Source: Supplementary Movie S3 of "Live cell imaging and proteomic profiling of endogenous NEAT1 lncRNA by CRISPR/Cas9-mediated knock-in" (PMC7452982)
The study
The authors insert a 24-repeat MS2 tag at the distal end of the endogenous NEAT1 locus in human HEK293T cells, to follow this long noncoding RNA in live cells and isolate the proteins bound to it. NEAT1 is the scaffold RNA of paraspeckles, membraneless bodies in the nucleus; SFPQ is a paraspeckle protein.

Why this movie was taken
To test long-term imaging and follow cells after a drug is withdrawn. Knock-in cells were treated for 6 h with 5 µmol/L camptothecin (CPT, a topoisomerase I inhibitor), then put in normal medium and filmed. Red: NEAT1 RNA, through the MS2-binding protein tdMCP-mScarlet. Green: stably expressed GFP-SFPQ. One merged view, projected from confocal z-stacks, every 15 min for 14 h; the printed clock starts at 0. Scale bar 10 µm.

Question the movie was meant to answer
After CPT is removed, do the distributions of NEAT1 and SFPQ in the nucleus change, and if so how and when?

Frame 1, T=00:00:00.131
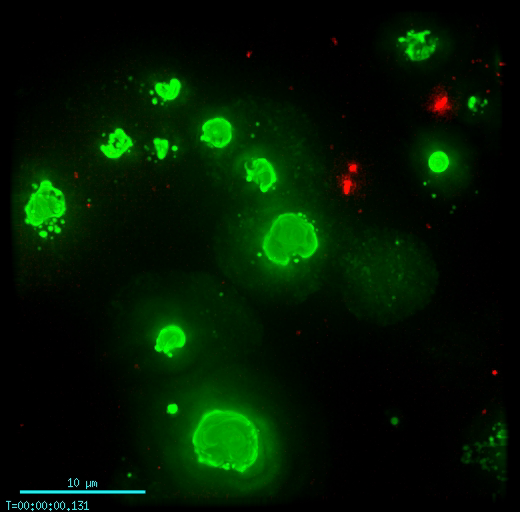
These HEK293T cells carry a tagged NEAT1 RNA, read out by tdMCP-mScarlet, and express GFP-SFPQ. Normally, polymerase II makes NEAT1 continuously, and the long isoform recruits SFPQ and partner proteins while it is still being transcribed, building paraspeckles: small nuclear bodies in which the RNA and SFPQ coincide, with more SFPQ spread through the nucleoplasm. Camptothecin traps topoisomerase I on DNA, stalling transcription and breaking DNA during replication. Removing it lets the trapped complexes reverse, so the film asks whether the RNA and its protein return to their normal arrangement.

At the start, SFPQ is far from that state. It has concentrated into rounded, notched or lobed masses about 2–6 µm across, several with brighter rims and small satellite droplets, while a faint haze outlines the nuclei around them. NEAT1 is nearly absent from these nuclei: the left one holds a weak diffuse reporter signal and a few specks. The brightest reporter clusters lie in unlabelled space between nuclei, so they are probably aggregates or debris outside nuclei, not NEAT1 separated from SFPQ.

In other work, camptothecin sends FUS, another paraspeckle protein, into nucleoli and nucleolar caps, and it leaves again as transcription recovers (PMC6391683). The SFPQ masses are probably related nucleolar accumulations, but no nucleolar marker confirms this.

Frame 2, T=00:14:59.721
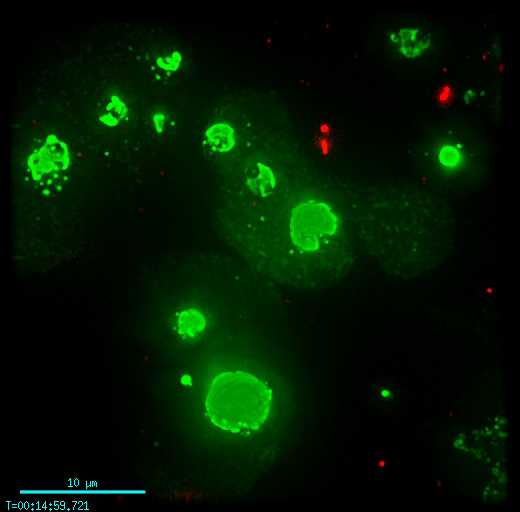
SFPQ has begun to leave its large masses within 15 minutes. Several that looked nearly solid now have gaps, leaving curved shells, strands and droplets, and the summed SFPQ signal of masses in the upper-left and central nuclei has dropped by roughly 6–30%. The largest mass changes little. Over the same interval the nucleoplasmic SFPQ haze and its fine specks become easier to see. Probably, as polymerase II resumes after CPT reversal, new transcripts compete for this RNA-binding protein and draw it back into the nucleoplasm; a shift in focus could contribute to the haze but not readily to the new gaps.

The haze now outlines whole nuclei about 10–15 µm across, and one continuous outline holds at least three masses, which fits accumulations around several nucleoli in living nuclei.

The bright reporter clusters still lie between the SFPQ-labelled nuclei, with no nuclear haze around them. They are probably outside nuclei, so they say little about NEAT1. Nuclear NEAT1 remains limited to faint specks.

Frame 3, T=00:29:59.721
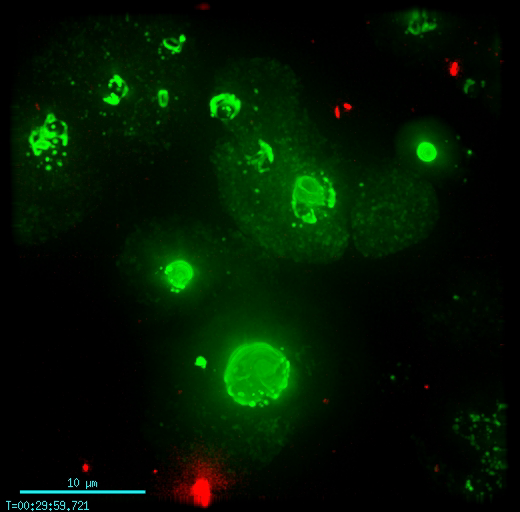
SFPQ is still being released, but unevenly between cells. In the central nucleus, its notched mass has opened into a thin shell, a separate curved strip and droplets, and smaller accumulations in the upper-left nuclei have thinned into rings and strands; about a third of the starting SFPQ signal has gone from these masses. Meanwhile the nucleoplasmic SFPQ haze makes these nuclei stand out more clearly, consistent with protein moving back into the nucleoplasm. The largest mass and the compact one left of centre keep their SFPQ, so those cells are slower, perhaps because transcription or DNA repair recovers less readily there.

The bright rims, curved surface lines and peeling patches suggest coats over rounded cores, which look filled in projection. That fits SFPQ wrapped around nucleoli, still unproven here.

The reporter clusters between nuclei have lost most of their halos and have moved relative to the nuclei, as loose material outside nuclei would. The bright one at the lower edge probably came into view as the cells drifted upward, so it is not evidence of new NEAT1 synthesis.

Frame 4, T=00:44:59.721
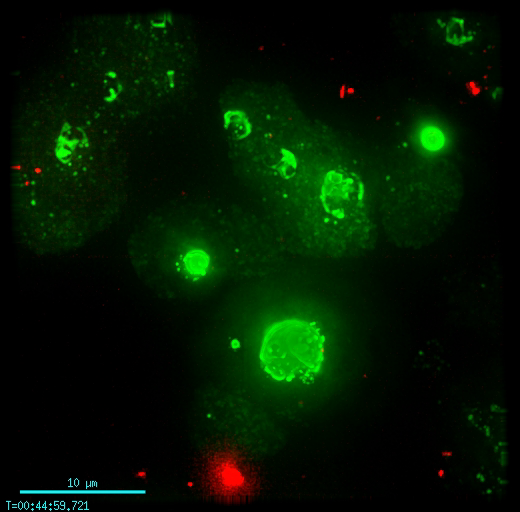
SFPQ keeps leaving its nucleolus-like coats in the faster cells. In the upper-left nuclei the coats have thinned to broken arcs and strands, and over half of their starting SFPQ signal has gone, while the central nucleus retains a thin, gapped shell. The slow cells are only starting to rearrange: the largest accumulation is still between 5 and 6 µm across and has lost no measurable SFPQ, but its right and lower margins have broken into beads and its small satellite has become a ring. The compact mass left of centre also persists, although its nucleus now stands out by SFPQ haze. Breakup at the margin while the total stays the same fits a coat loosening before it is released.

Nuclear NEAT1 foci are now visible in the left nucleus, at the edge of the field. They probably drifted into view, and they lie in diffuse reporter signal without an SFPQ-rich body, so NEAT1 and SFPQ are separated in this nucleus at least. A tiny NEAT1 speck touching the largest coat is too brief to call assembly.

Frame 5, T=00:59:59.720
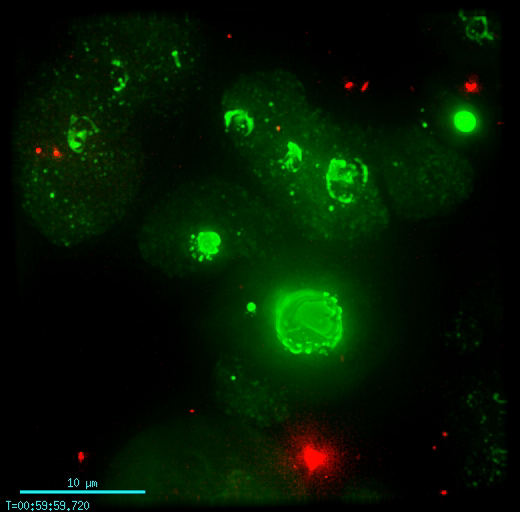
SFPQ release continues in the upper-left nucleus but slows in the central one, while its mixing with NEAT1 is at most just starting. The left coat has thinned to faint arcs, with many fine SFPQ specks through the surrounding nucleoplasm, and it lost about two-fifths of its remaining SFPQ in this interval; the central coats changed little. The compact mass left of centre is now lobed, with droplets along its lower edge, but any loss there is small. The largest mass keeps its size and beaded margin, and the smooth sphere at upper right remains solid. The satellite that had looked ring-like is filled again, so its ring was not reliable evidence of release.

A small NEAT1 focus in the central nucleus has overlapped SFPQ in both frames and travelled with the nucleus: a candidate early paraspeckle, although projection could superimpose them. Two foci in the left nucleus also move with it, supporting a nuclear location. The bright lower cluster, if the same object, shifted about 7 µm against 2–3 µm for its neighbours, which supports loose material or debris outside nuclei.

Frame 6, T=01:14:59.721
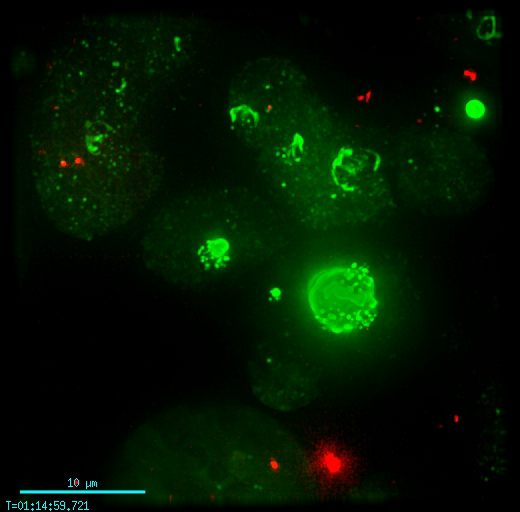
The slower cells are breaking their SFPQ coats into droplets without yet giving up measurable SFPQ. On the largest accumulation, beads have separated and spread from the right and lower margins over the face, while the left side stays smooth. The compact mass left of centre has a smaller core and a looser cluster of droplets, and the small satellite also has more distinct droplets beside it. Rounded, separating fragments suggest a cohesive, partly fluid SFPQ condensate losing its hold on the surface beneath; the summed SFPQ signal of the largest accumulation does not fall, so fragmentation comes before release here. The upper-right sphere remains intact, while the upper-left coats have faded further and the largest central coat lost over a third of its SFPQ.

Paraspeckle assembly still lags behind. The candidate NEAT1 focus in the central nucleus shifted with a nearby SFPQ speck, supporting a nuclear location, but has not visibly gained SFPQ. Another NEAT1 focus now overlies the lower nucleus without an SFPQ-rich body; drift could have brought it into view. The bright lower cluster lies beyond that nucleus's edge, strengthening the case that it is extranuclear.

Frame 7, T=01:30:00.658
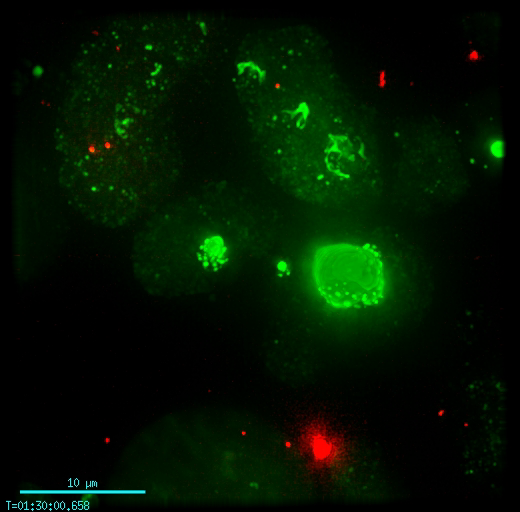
The SFPQ coats keep breaking down, now by reorganising into thinner networks. In the central nucleus, the curved shell over its largest core has split into a perforated mesh of strands, and its smaller neighbour has drawn out into branched tips. Left of centre, droplets almost surround a less distinct core. The coats probably retract and tear as SFPQ loses its grip on the underlying surface, though the central nucleus also turned, which alters the projected view.

The largest accumulation shows no net loss. It is more squared, with fewer droplets across its upper-right face, while beads persist below. Rotation or reshaping could explain this.

NEAT1 is still not nucleating SFPQ-rich bodies. The paired foci in the left nucleus moved about 2–3 µm with its coat remnants, keeping their spacing, which strengthens their nuclear location. Their slight SFPQ overlap could be nucleoplasmic haze. Small NEAT1 foci now over or beside the lower nucleus could be new or newly in view.

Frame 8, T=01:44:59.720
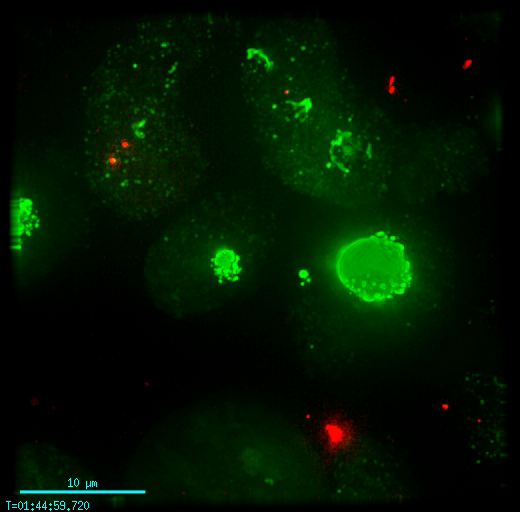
SFPQ keeps leaving its coats, fastest in the central nucleus. There, the mesh over the largest core is reduced to one curved strand and a detached strip, exposing a faintly labelled round core. This supports a coat around a pre-existing body, probably a nucleolus, rather than a solid SFPQ mass. Left of centre, droplets still surround a rounded core, with little net loss. The largest accumulation is rounded again, with beads still along its right and lower margins, so its squared outline was temporary. A similarly beaded mass has drifted in at the left edge, so droplet breakup is shared by several cells.

The paired NEAT1 foci have turned and separated slightly, and the lower one now overlaps SFPQ more clearly: another candidate early paraspeckle, unless projection superimposes them. The central focus moved about 1 µm relative to the coat remnants without gaining SFPQ, so shared motion is weaker evidence of its nuclear location. One focus over the lower nucleus has disappeared, weakening the case for new synthesis there.

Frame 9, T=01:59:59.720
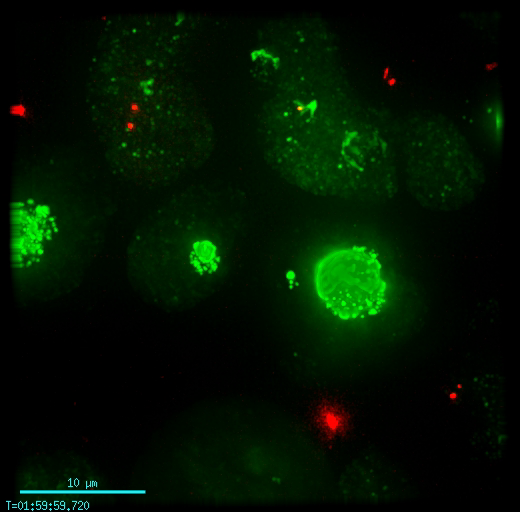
SFPQ's hold on its underlying surface is failing along a moving front. On the largest accumulation, a smooth coat remains over the upper left and ends at a scalloped edge; beyond it, finer and more numerous droplets cover the lower part and right margin. This looks like a continuous film breaking into beads as its adhesion weakens, which again supports droplet breakup here, although rotation could exaggerate the advance. The accumulation's size has not visibly fallen, so the change so far is mainly rearrangement. The mass entering at the left edge is beaded throughout, whereas the central nucleus retains only faint strands around its largest core, so cells are at different stages.

The central NEAT1 focus now overlaps SFPQ at the tip of a coat remnant. This could be early association, or simply contact or projection. The lower paired focus has lost its clear SFPQ overlap, so the earlier candidate paraspeckle there was not stable. Stable NEAT1–SFPQ bodies are still not evident after two hours.

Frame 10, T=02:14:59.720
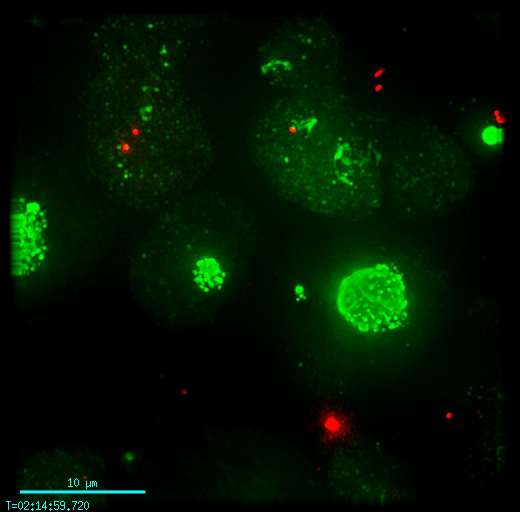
SFPQ's coat on the largest accumulation is now breaking up in more than one place. Droplets have become clear across its upper-right face, beyond the scalloped edge, while the remaining film at the left shows a distinct ring-shaped fold. Tearing at several weak points therefore fits better than the single moving front proposed earlier, although rotation may have brought some droplets into view. The accumulation has not shrunk, so SFPQ is still mainly rearranging there. Left of centre, the smooth core has become more lobed above larger, rounder droplets, which suggests some fragments are fusing. The central nucleus keeps its strands with little further loss, and the smooth sphere at the right edge, probably the one seen before, shows no beading.

NEAT1 remains at the tip of the central coat remnant and moved with it, but its SFPQ overlap has decreased, favouring contact over assembly. The lower paired focus again overlaps an SFPQ speck; after its earlier reversal, this is not yet a stable paraspeckle.

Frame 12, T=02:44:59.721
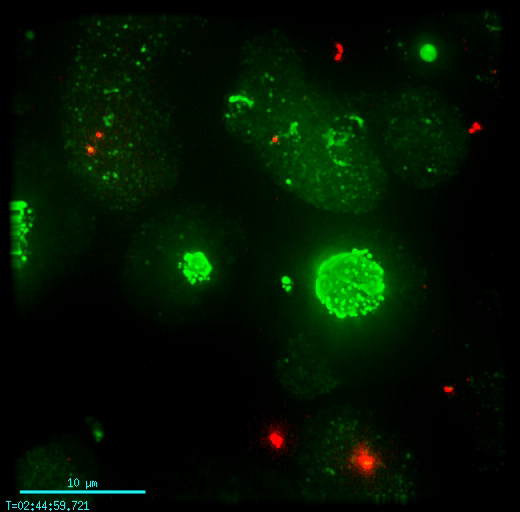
SFPQ is still rearranging more than leaving the slow cells, while NEAT1 and SFPQ now share a place more convincingly. On the largest accumulation, separate droplets now dot most of the face, leaving smooth film mainly at the upper left. The accumulation stays about 5–6 µm wide. Left of centre, droplets have drawn closer to the core, so fusion or reattachment probably offsets any release there. The central coats persist as arcs around dim round cores.

A NEAT1 cluster with a diffuse halo has entered at the lower edge with its SFPQ-labelled nucleus, and SFPQ overlaps its bright centre. The similar cluster nearby shows no such overlap, which argues against simple bleed-through. It could be a paraspeckle, but its assembly was not seen. The lower paired focus has kept its SFPQ overlap, strengthening that candidate, whereas the central focus overlapped only briefly.

The smooth sphere travelled about 8 µm, against 2–3 µm for neighbours, so it is probably debris or a loose dying cell, not a slow-recovering nucleus.

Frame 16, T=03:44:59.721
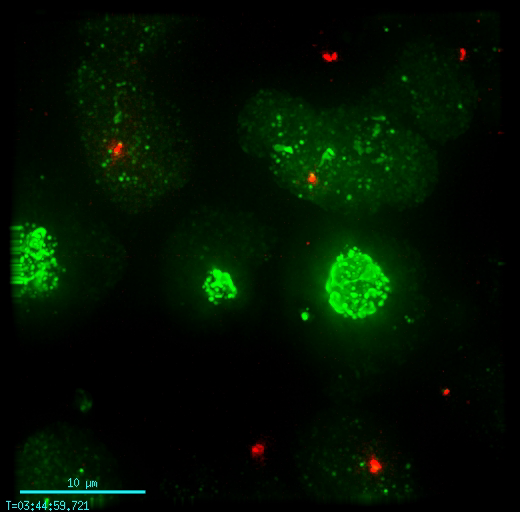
SFPQ release has nearly finished in the central nucleus, and NEAT1 now shows signs of rebuilding there. The arcs around that nucleus's round cores have broken up into short rods and scattered specks within a strong SFPQ haze. Its NEAT1 focus has enlarged, gained a faint halo, and overlapped SFPQ at its edge late in the hour. In the left nucleus, the paired foci have drawn together into one irregular cluster with a broader halo. These halos are probably newly made NEAT1 around its gene, an early step in paraspeckle assembly, but merging or rotation could also produce the larger clusters.

The slow cells are still fragmenting their SFPQ. Left of centre, the solid core has become an open cluster of droplets, and the largest accumulation has lost more smooth film and narrowed slightly. Its satellite droplets have rounded into one main drop, as a fluid condensate would.

In the lower nucleus, the NEAT1 cluster's halo has shrunk and its central SFPQ overlap is less clear, weakening that paraspeckle candidate.

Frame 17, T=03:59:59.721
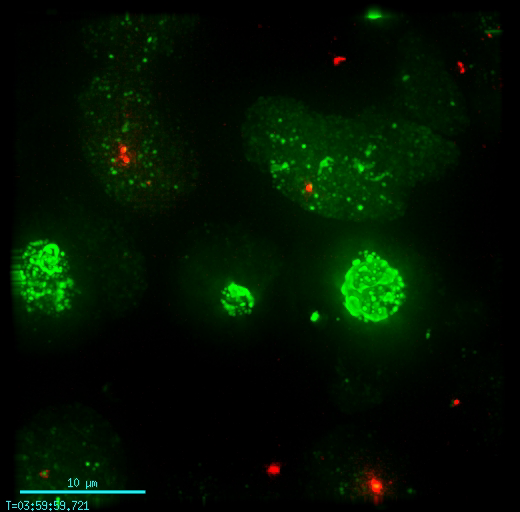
NEAT1 shows more signs of renewed production in two nuclei this interval, while SFPQ mostly rearranges. In the lower nucleus, the NEAT1 cluster's diffuse halo has broadened again around a bright centre that once more overlaps SFPQ. In the left nucleus, a halo with scattered specks surrounds two touching foci. Both fit transcripts accumulating around their gene, though the halo's earlier loss makes this tentative. In the lower-left nucleus a small NEAT1 patch surrounding an SFPQ speck has also appeared, where none was clear before; it could be a new paraspeckle or one that moved into focus.

The left foci had only moved close together, so the earlier single cluster was not fusion. The central focus is slightly smaller but keeps its faint halo and an SFPQ spot at its edge, so there is no real loss there, and SFPQ strands still persist in that nucleus.

Left of centre, SFPQ now forms a thick cap and a droplet arc around a dim core, supporting a coated nucleolus. The largest accumulation keeps its size, smooth folds and droplets, so its release remains slow.

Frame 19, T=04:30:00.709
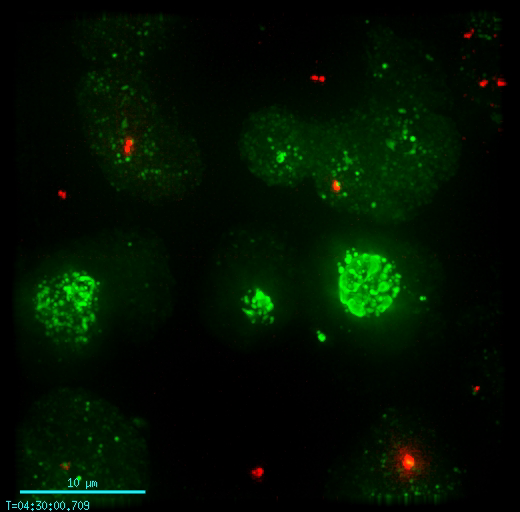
NEAT1 and SFPQ now associate more persistently, as expected if new transcripts are starting to rebuild paraspeckles. In the lower nucleus, NEAT1's halo has become broader and more even over both intervals around a bright centre that keeps its SFPQ overlap, probably RNA accumulating around its gene. The central nucleus's focus has stayed SFPQ-positive, growing at first and then shrinking back. In the lower-left nucleus, NEAT1 stays faint but sits on a compact SFPQ dot, brightest at 4:15, which makes a small paraspeckle there plausible. The left pair's halo has shrunk, so NEAT1 recovery is not uniform.

In the central nucleus, most SFPQ strands persisted at first, then gave way to compact specks in the last 15 minutes. The nucleus also became deeply notched, so turning or overlapping nuclei could exaggerate this last change.

The slow cells are now starting to lose SFPQ. The largest accumulation keeps its size, with coarse droplets and smooth patches, but its summed SFPQ has fallen by about a tenth, and the compact one left of centre has also dimmed. The left-edge accumulation has loosened into droplets and short strands, and its ring-like fold has opened into an arc. It lies inside a much larger, faintly labelled nucleus, supporting a perinucleolar coat.

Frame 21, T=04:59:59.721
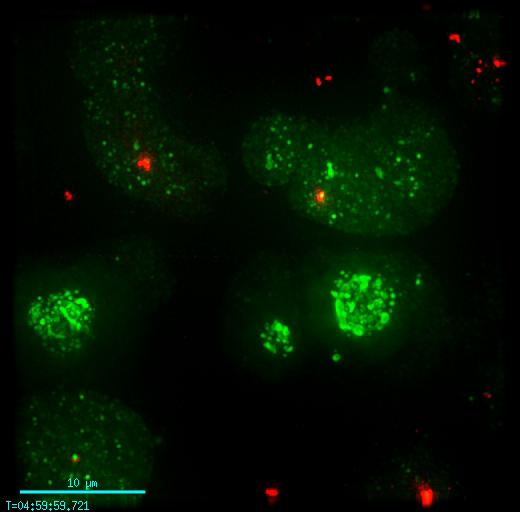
SFPQ's coats are now opening up in the slow cells as well, and protein is leaving. On the largest accumulation, the smooth folds seen half an hour ago broke up in steps into separate droplets, with gaps exposing a dim core and a smooth strip left along one side. Its outline stays about 5 µm wide while its summed SFPQ falls by about a sixth in half an hour, as expected if a coat thins over a persistent body, probably a nucleolus. Left of centre, droplets have also spread apart and dimmed somewhat, and the satellite has rounded into one dimmer drop. The left-edge accumulation only rearranged.

NEAT1–SFPQ association is lasting longer. The central focus kept its SFPQ overlap and gained a faint halo while shifting over 1 µm, making chance superposition less likely. In the lower-left nucleus, NEAT1 still surrounds a bright SFPQ speck. The left pair has become one irregular cluster with a wider halo, possibly new RNA, though fusion is unproven. The lower nucleus has moved to the edge of the imaged field, so its shrunken halo cannot be read as NEAT1 loss.

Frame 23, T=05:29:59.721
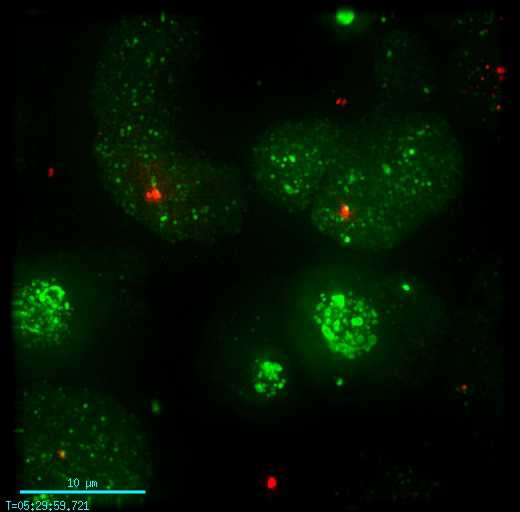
NEAT1 continues to rebuild around persistent foci. In the left nucleus, its halo has spread over both intervals to several micrometres, probably newly made RNA diffusing from its gene, while an SFPQ speck stays beside the cluster. The cluster has resolved into separate foci again, so last time's merging was not fusion. In the central nucleus, the focus remains SFPQ-positive after moving about 2 µm, and nearby SFPQ rods have dispersed into finer specks. The lower-left focus also keeps its SFPQ overlap, which strengthens both candidate paraspeckles.

A sharp cleft now separates the central nucleus from its left lobe: it may be deeply lobed, or two nuclei pressed together or overlapping.

On the largest accumulation, the smooth strip has broken up further as SFPQ gathers into rounder droplets and one bright patch, while the summed SFPQ falls by another sixth, so droplets round up and lose protein together. Left of centre, droplets spread and then regrouped into a cap with no net loss, favouring reversible rearrangement there. The lower NEAT1 nucleus has largely left the field.

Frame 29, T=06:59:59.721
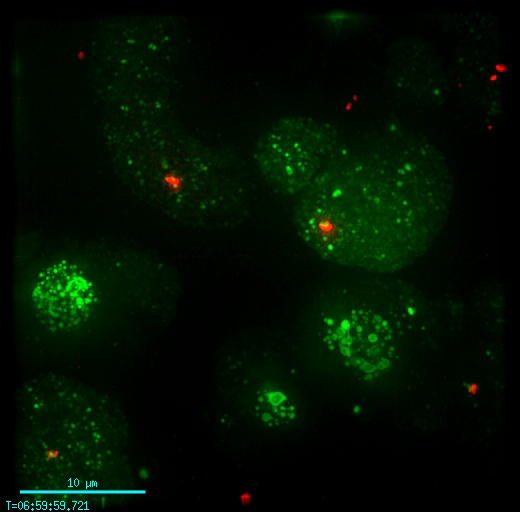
SFPQ is now leaving its remaining condensates in the largest accumulation, not just breaking into droplets. There, droplets dimmed and spread apart over a still roughly 5 µm-wide area, cutting the summed SFPQ by about a third, and several larger ones changed from filled to bright-rimmed rings. Left of centre, the cap likewise became a hollow shell with droplets beside it, with little net loss. SFPQ probably drains from the droplet interiors or coats another phase inside them. Bleaching cannot explain the dimming, because the central nucleus's SFPQ haze holds steady. The left-edge accumulation, now fully in view, remains densely beaded and undimmed.

NEAT1 assembly is strengthening in places. The central focus kept its SFPQ overlap throughout, growing to over 1 µm with a halo, which makes a paraspeckle more convincing. The lower-left focus also stays SFPQ-associated and has begun to grow. At the lower right, a weak NEAT1 focus already touching SFPQ droplets brightened late. The left nucleus's broad halo faded early while its foci compacted, so last time's spread was not sustained accumulation.

The central lobes have rounded apart, favouring two nuclei, though a hidden bridge remains possible.

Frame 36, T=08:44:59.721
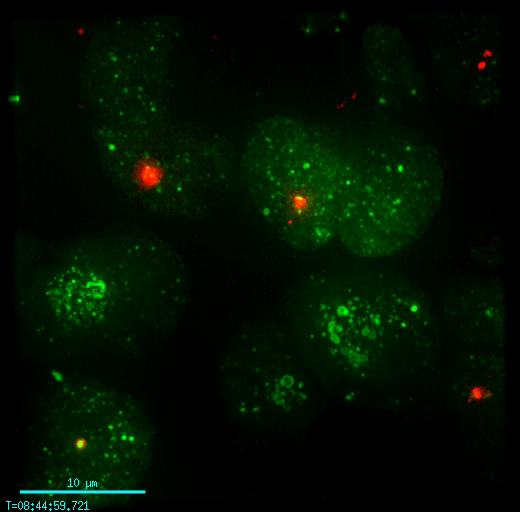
NEAT1 is now accumulating strongly, with SFPQ joining it in several cells. In the left nucleus the cluster first compacted, then rounded up by 8 h and in the last 15 minutes doubled its signal, expanding to about 2 µm with a halo, probably a burst of RNA around its gene; earlier halos there faded, so its persistence is untested. In the lower-left nucleus, NEAT1 thickened around a compact SFPQ-rich dot that brightened with it. In other work both ends of long NEAT1, including the tagged 3' end, lie in the paraspeckle shell (PMC11086011), so SFPQ inside NEAT1 is the most convincing paraspeckle yet. The lower-right focus also grew, to about 1 µm.

SFPQ release now reaches every slow cell. The left-edge accumulation lost over a third of its SFPQ, dimming into finer droplets beside one curved strip; the one left of centre lost about half, and the largest kept fading, while specks became clearer in the surrounding nucleoplasm. Steady haze in the central nucleus rules out bleaching as the main cause.

The central lobes' outlines cross in a brighter band before a new cleft opens with the NEAT1 focus in the left lobe. That fits two nuclei that overlap in projection, although one folded nucleus remains possible.

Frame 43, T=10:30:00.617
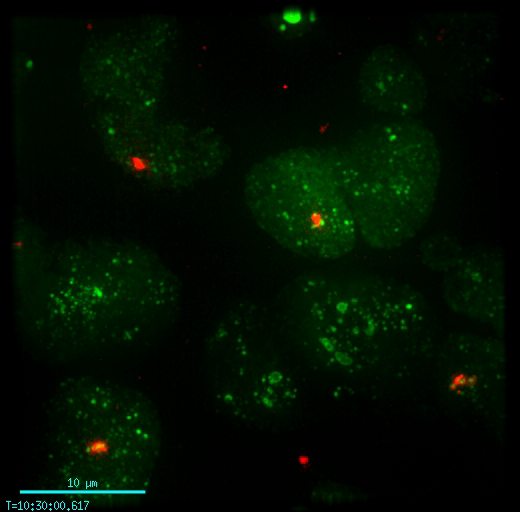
NEAT1 and SFPQ are now building larger shared assemblies in several nuclei. In the lower-left nucleus, NEAT1 outgrew the compact SFPQ-rich dot after 9 h, then spread into an elongated cluster nearly 2 µm long with several SFPQ spots still inside, so the single core-and-rim body gave way to a compound one. This fits new RNA adding to, or clustering, paraspeckles near the gene. The lower-right focus became lobed with SFPQ within it, and the central focus kept its SFPQ patches while its halo waxed and waned.

The left nucleus's sudden NEAT1 expansion was not sustained: it lost over a third of its signal within 15 minutes, then fluctuated around its level before the jump, with little SFPQ, so a transcription burst is now less certain.

SFPQ release continues in the slow cells. The left-edge accumulation scattered into fine specks, losing about half its SFPQ, its strip shrank to a small patch, and its nucleoplasmic haze rose slightly, which bleaching cannot explain. The largest accumulation faded further but keeps several rings. The central lobes' cleft shallowed and then deepened again, so their connection remains unresolved.

